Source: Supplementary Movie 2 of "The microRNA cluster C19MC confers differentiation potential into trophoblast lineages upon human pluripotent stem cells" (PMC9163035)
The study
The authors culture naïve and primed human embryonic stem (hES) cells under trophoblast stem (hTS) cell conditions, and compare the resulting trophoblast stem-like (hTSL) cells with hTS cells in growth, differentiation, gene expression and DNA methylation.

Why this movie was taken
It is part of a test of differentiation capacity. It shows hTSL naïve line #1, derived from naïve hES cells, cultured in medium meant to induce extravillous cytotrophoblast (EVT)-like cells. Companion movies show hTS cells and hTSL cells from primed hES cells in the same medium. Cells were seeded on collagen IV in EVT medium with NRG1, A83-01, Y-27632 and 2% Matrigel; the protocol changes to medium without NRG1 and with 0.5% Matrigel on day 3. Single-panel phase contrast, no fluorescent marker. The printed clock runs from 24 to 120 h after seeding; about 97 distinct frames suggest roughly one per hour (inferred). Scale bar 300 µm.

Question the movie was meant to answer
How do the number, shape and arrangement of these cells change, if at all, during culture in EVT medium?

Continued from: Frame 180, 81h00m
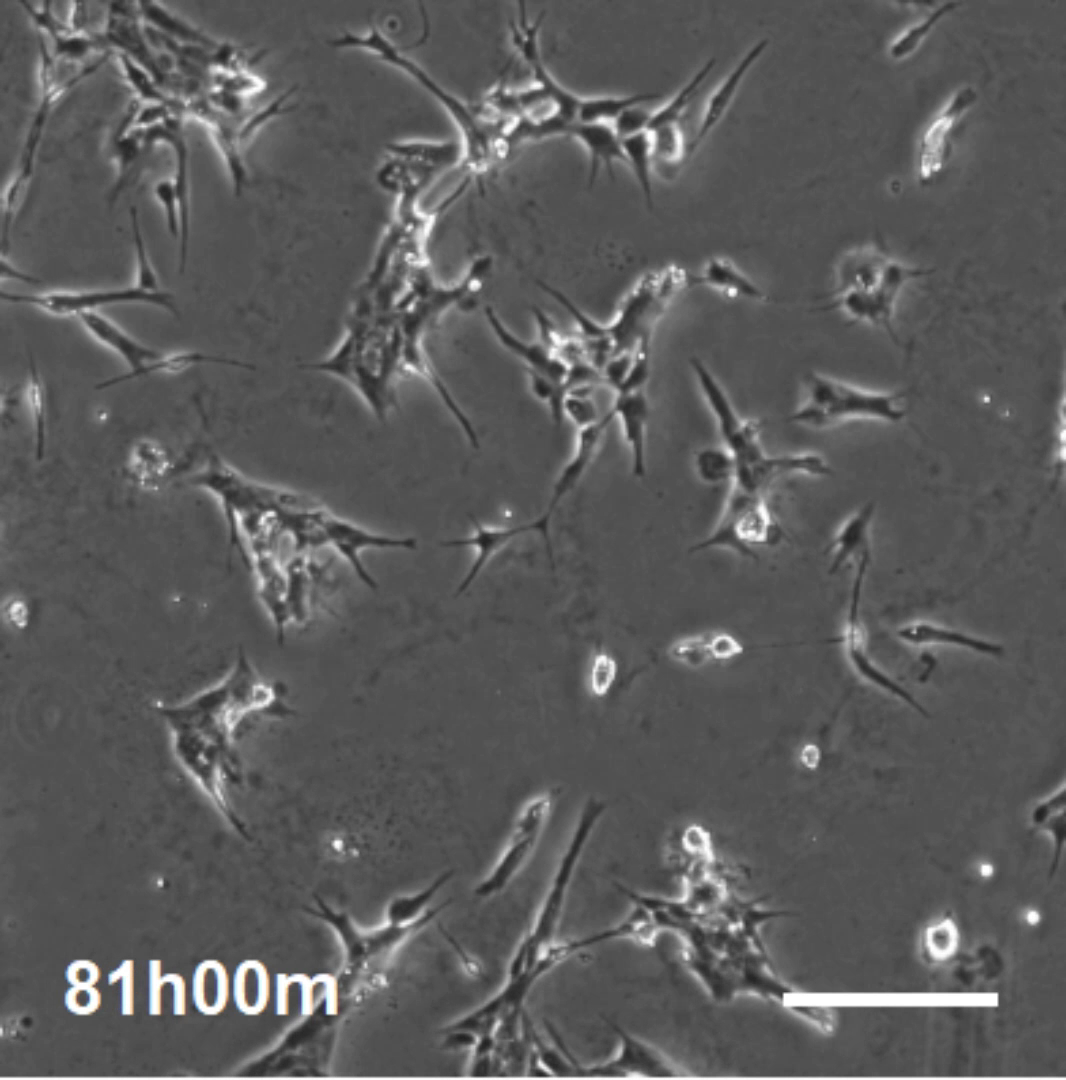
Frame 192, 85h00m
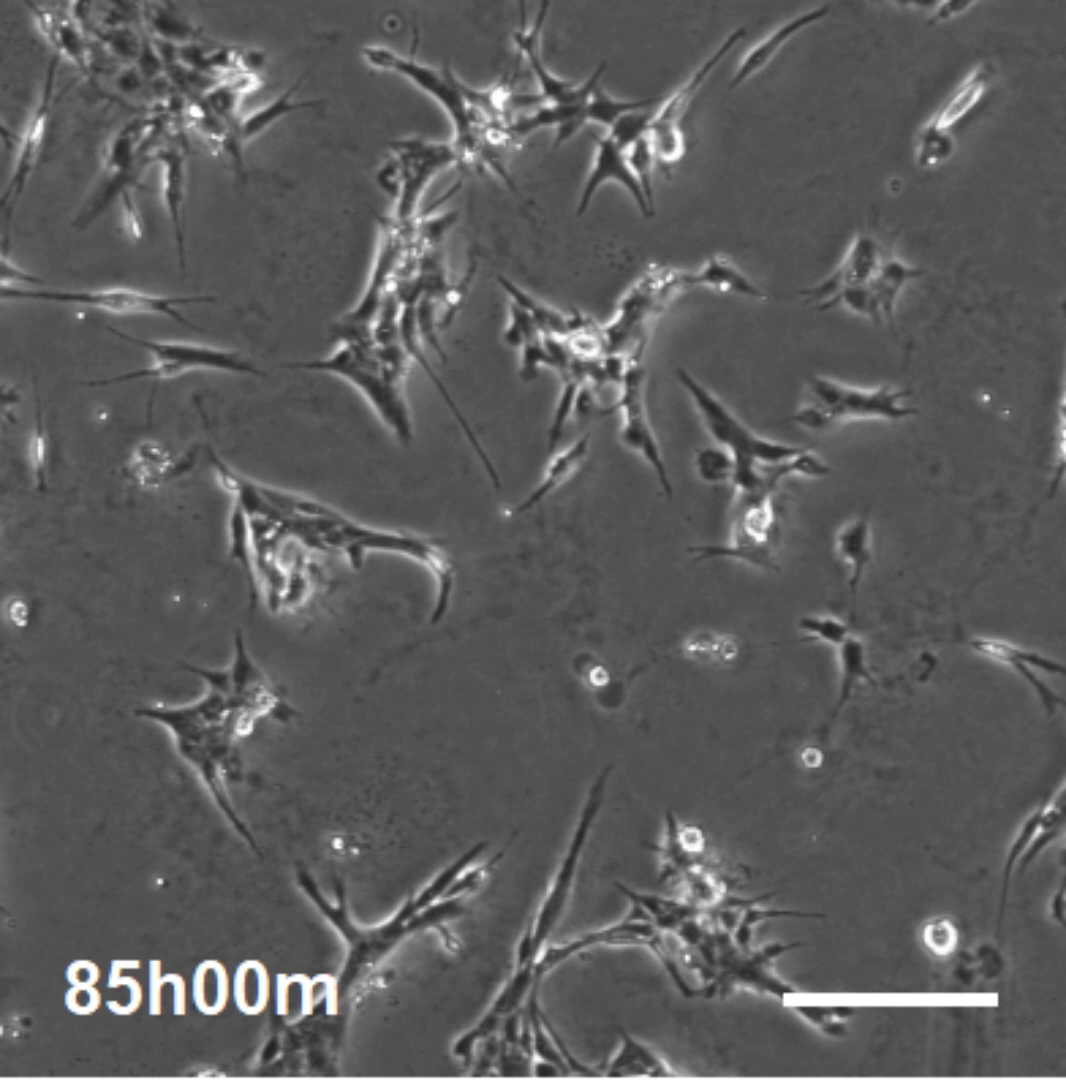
The cells keep trading contacts, and a new bridge proves short-lived. The star-shaped cell below the central cluster meets the neighbouring group's outgrowth by 82 h, making a continuous chain that thins through 84 h and parts by 85 h. The star apparently stays with its new group as a bent tip, while the adjoining cell is left as a free spindle, also separated from the central cluster. Probably opposing traction on weak, cadherin-poor junctions breaks the chain. Elsewhere, a free spindle joins the lowest Y-shaped group by 83 h, while another migrates away from the upper star at roughly 25 µm/h.

Several cells divide. The two spheres near the right edge are both doublets at 82 h and spreading again by 83 h. The long cell at right keeps its thin fibres while its body rounds at 83 h; two bright bodies touch there at 84 h and are two separate dark cells by 85 h. Elongated, process-bearing cells therefore still enter mitosis.

Not all survive: the rounded pair near mid-field turns dim and granular, and a nearby round cell develops dark, bleb-like lobes, both probably degenerating.

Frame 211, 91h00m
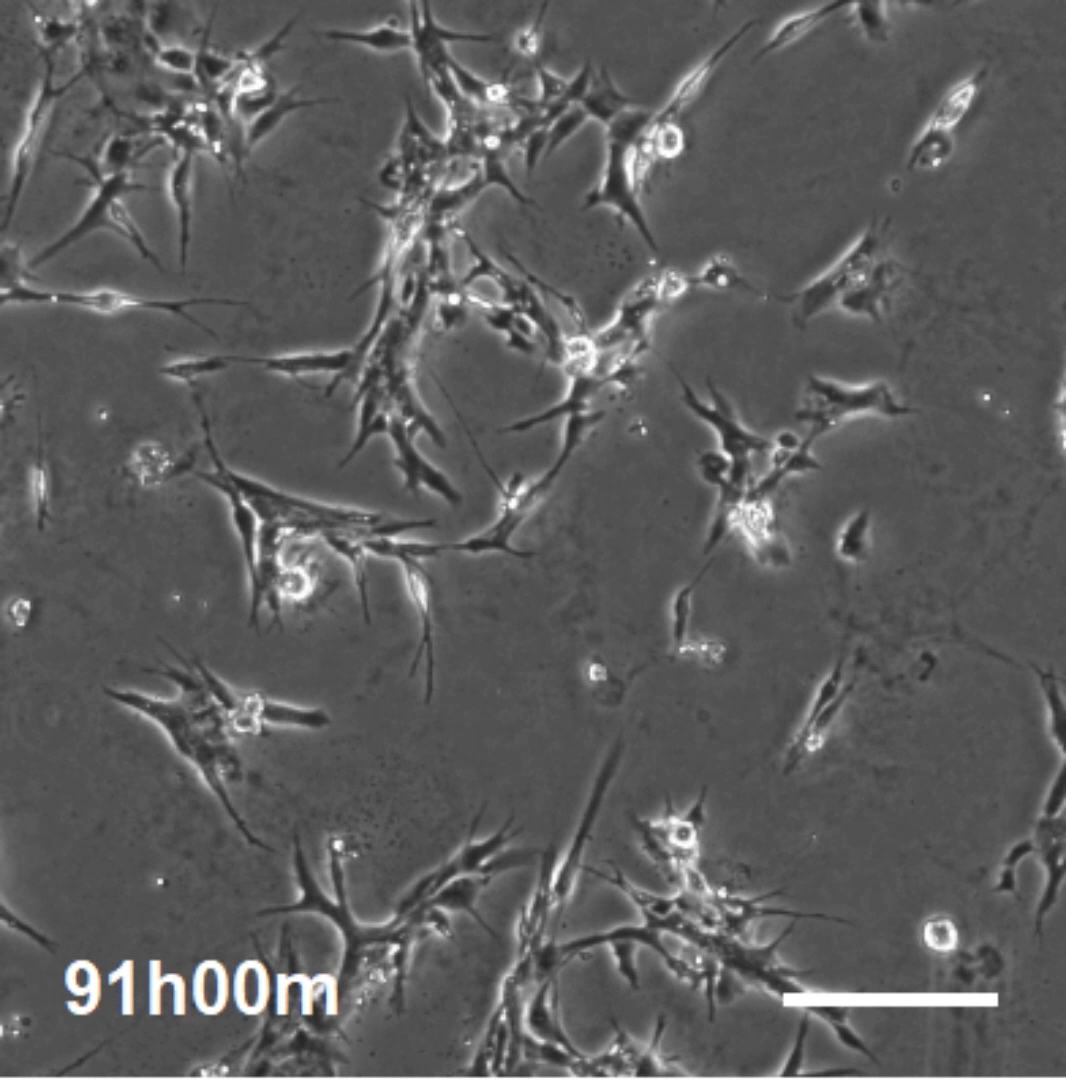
The chain that broke by 85 h now repairs itself and becomes part of a larger network. The freed spindle regains contact with the central cluster by 86 h, and by 88 h it meets a tip growing from the group it had lost, so the break reflected weak adhesion rather than loss of motility or contact capacity. This link has held for three hours. Short outgrowths also join the central cluster to the upper strand by about 89-90 h, leaving cell-free gaps inside the mesh; probably protrusions adhere wherever they meet, without epithelial sealing.

Dispersal continues alongside. The central cluster's right leg releases a small cell between 86 and 87 h, which crawls away at roughly 40 µm/h and reaches the degenerating pair by 91 h. Another spindle leaves the cluster around 89 h and apparently joins the new bridge by 90 h.

The two sister cells at right lengthen and slide alongside each other. The right-hand star's long arm shortens to a bright sphere at 88 h and has extended two new processes by 89 h, probably another division. The persistently round cell at lower right still has not re-spread.

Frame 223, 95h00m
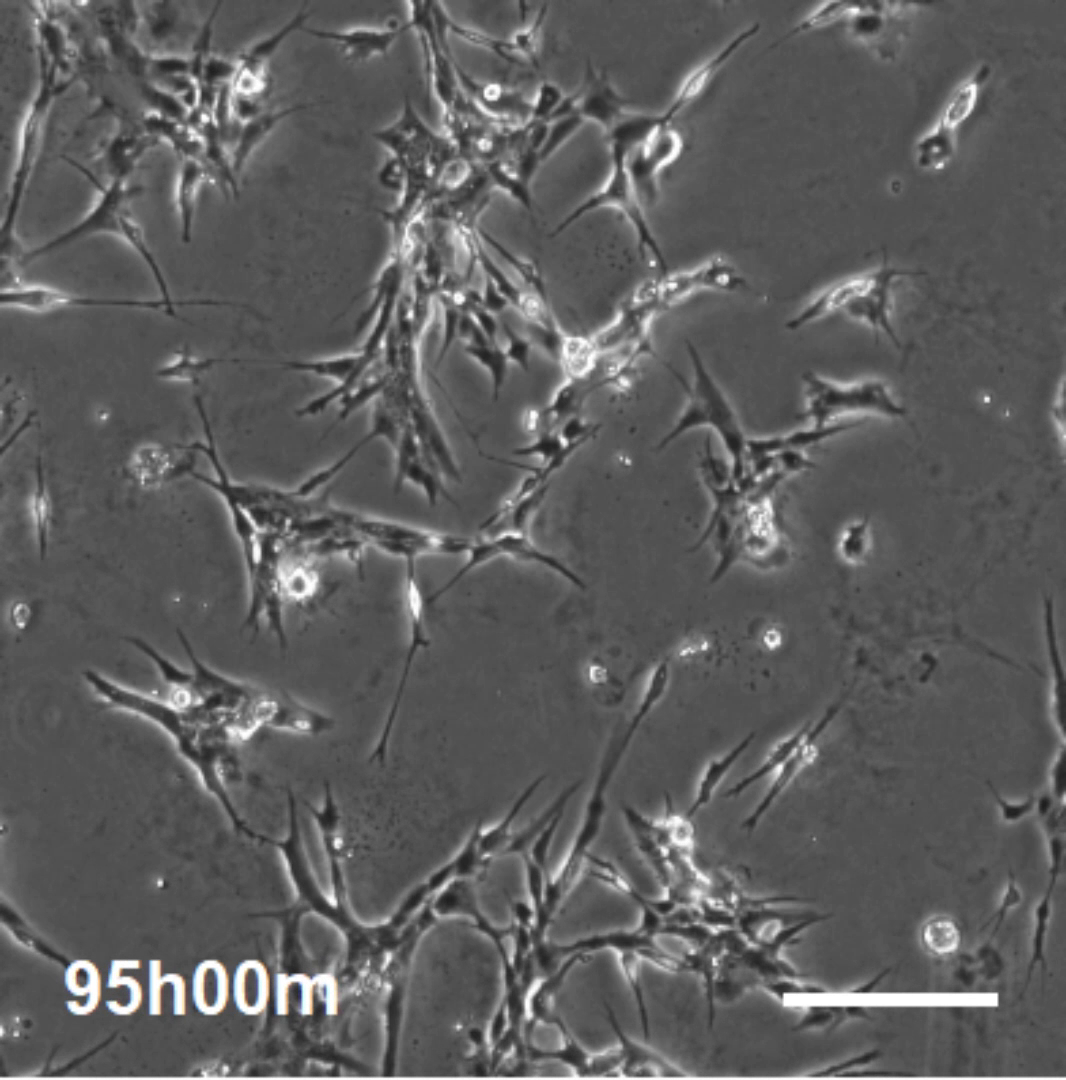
The network is gaining cells by division within it. The elongated cell bridging the upper strand and the lower group rounds to a sphere by 92 h, opening a gap; two bright, touching spheres occupy its place at 93 h, and by 94 h elongated cells restore the bridge. A second bright doublet appears beside the bridge at 95 h, where the strand is becoming crowded with small bodies. My three-hour bridge was therefore not lasting, but broke through mitotic rounding rather than junction failure: a dividing cell gives up most of its substrate and neighbour contact for an hour or two, then its daughters reattach.

Elsewhere, protrusions test contacts. The central cluster's right leg reaches the lower group's node at 93 h and retracts by 95 h, while another outgrowth reaches that group farther left. The left-hand group now touches the branched star below it.

The cell released at 86-87 h moves past the degenerating pair and apparently meets the lowest group's long tip by 95 h, while a round, probably dead body drifts loose. The slender pair at right separates further.

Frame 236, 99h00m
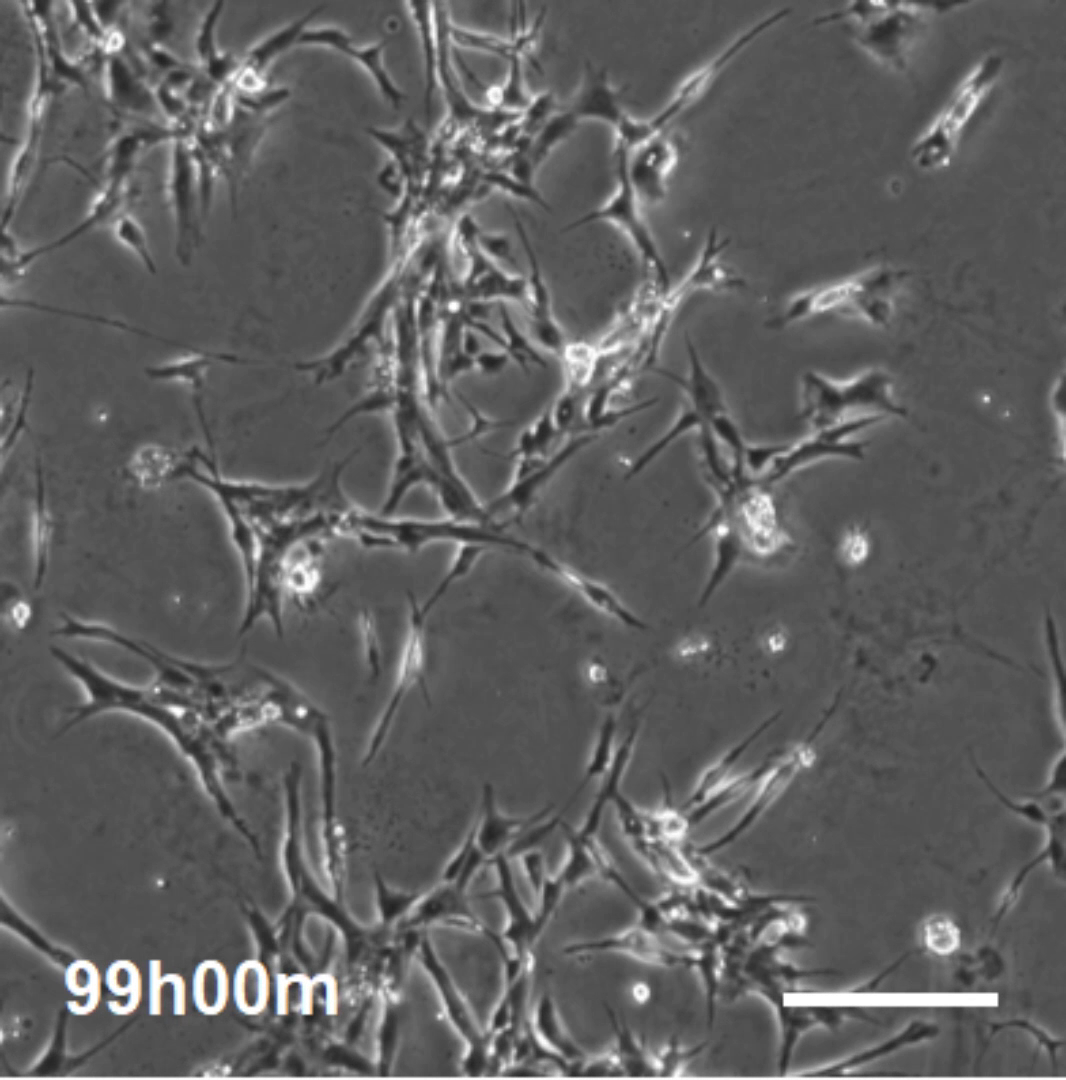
The network is rewiring: cells close one gap while opening another, so connectivity changes without the groups becoming a sheet. The central cluster's right leg, which had retracted by 95 h, advances again and joins the lower group's node by 98–99 h, adding a second route beside the repaired bridge. The left-hand group loses contact with the branched star at its lower leg, but by 98 h a long process links them elsewhere. Between the two lowest groups, one arm parts at 97–98 h while a neighbouring link holds. Repeated probing and weak adhesion probably explain this give and take.

Dispersal persists: a small spindle emerges beneath the lower group and is free by 99 h, near a hanging spindle now met by another arm. The lowest group's long tip withdraws at roughly 20–25 µm/h while a second cell climbs beside it.

One cell there rounds at 96 h and is branched by 97 h; without a visible doublet, this is only weak evidence for division.

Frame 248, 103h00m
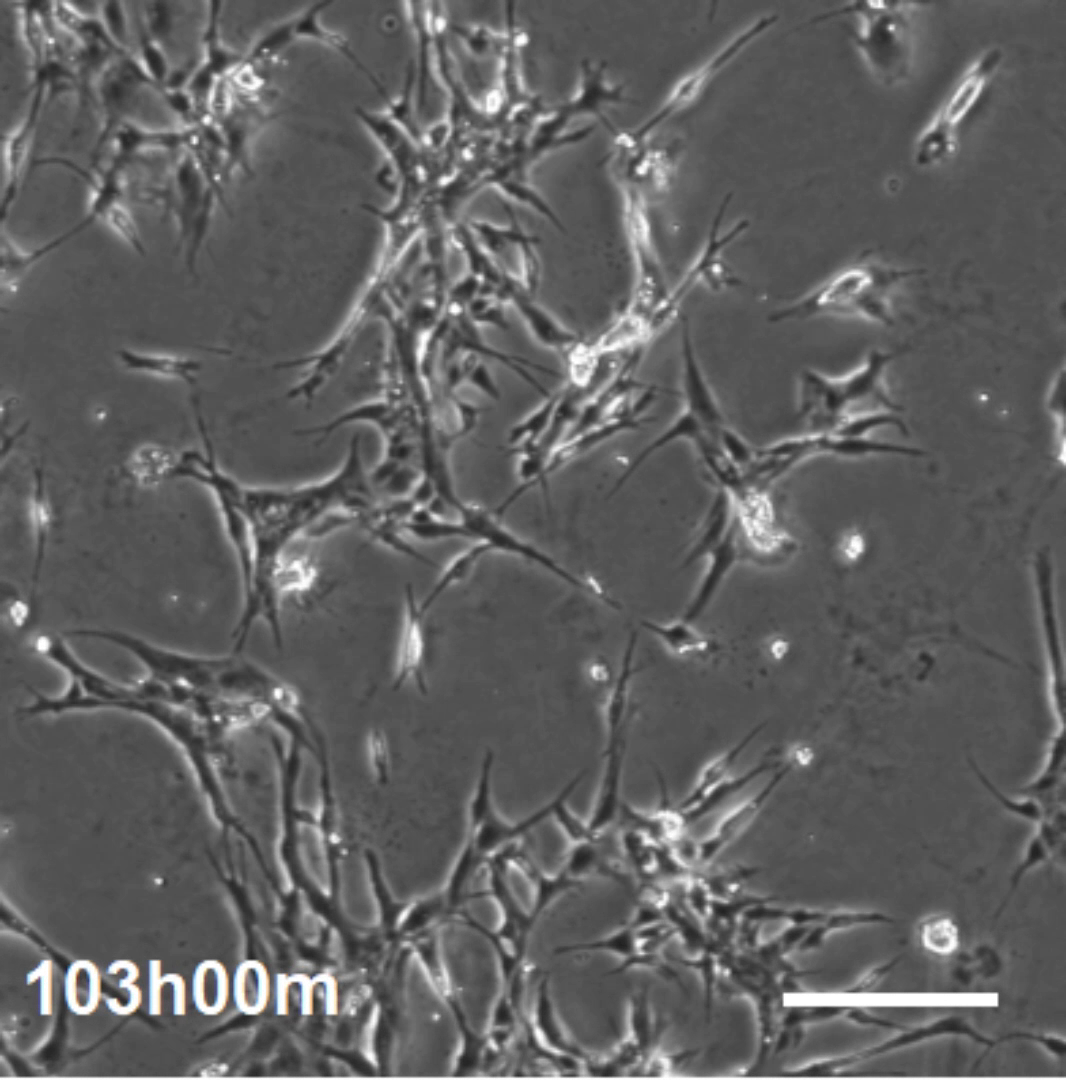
The network is trading width for density: its core legs draw together while its edge cells pull free and explore. Beneath the central cluster, the separate legs gather into a thicker trunk, and small cells fill the triangular gap at the lower group's node by about 101-103 h. Probably contractile pull along adhering cells, plus crawling into the gap, achieves this without sheet formation.

Edges stay labile. The second route to that node thins to a thread, and the central cluster's upper right arm parts from the neighbouring strand by 101 h. That strand then loses a side process and brightens, suggesting it has contracted.

The spindle leading the lower group's long right arm advances at roughly 30-35 µm/h, separates by 103 h and appears to touch the right star's lower arm beside the degenerating pair. The small free spindle migrates away at about 40 µm/h. The left lower group regains a leg contact with the lowest group.

Division continues at the network's margins. Near the upper edge, a spindle left of the central cluster is a bright sphere at 101 h, still holding a thin fibre, and two cells part from that spot by 102-103 h. In the left lower group another cell rounds at 102 h and has flattened again by 103 h, a weaker candidate.

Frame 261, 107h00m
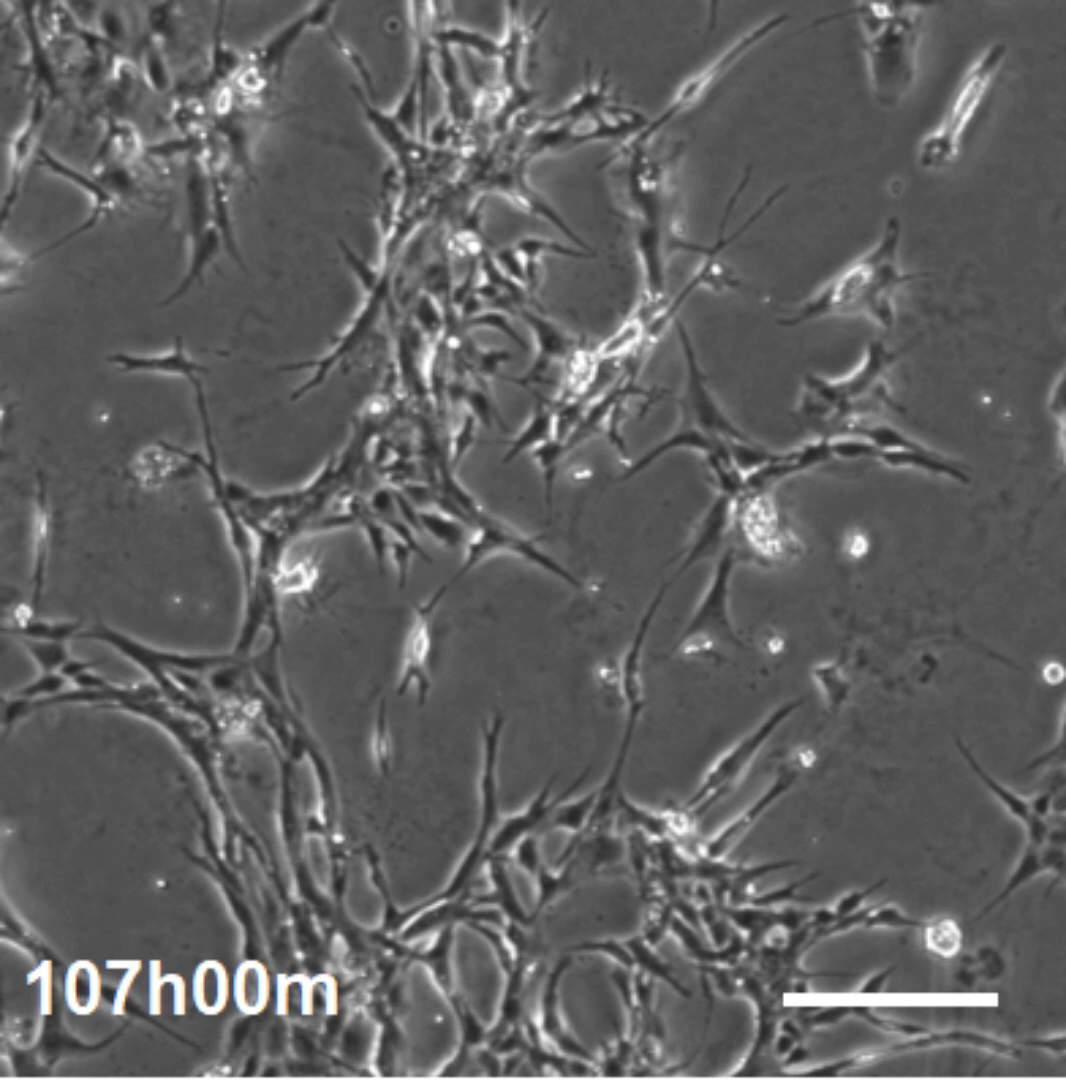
The network keeps reconnecting, and its motile cells use it as a temporary platform. The spindle that touched the right star's lower arm apparently moves on: it stretches away by 106 h, then its rear lets go and it is compact and free by 107 h, about 200 µm along, or roughly 50 µm/h. That sequence suggests a protruding front with a late-releasing tail, so enough contractility persists for retraction. Behind it, the star's arm broadens into a triangular cell, while the lowest group's upright process lengthens and meets the star.

The central cluster's upper right arm regains the contact lost by 101 h. The adjoining strand, which I called contracted, flattens from about 105 h, so that state was reversible. At the node, cells draw closer and sprout short new processes.

A long spindle at the right edge retracts, and a round body lies there at 106–107 h; mitosis and detachment both remain possible. One tip reaches the persistently round cell at lower right, which still does not spread.

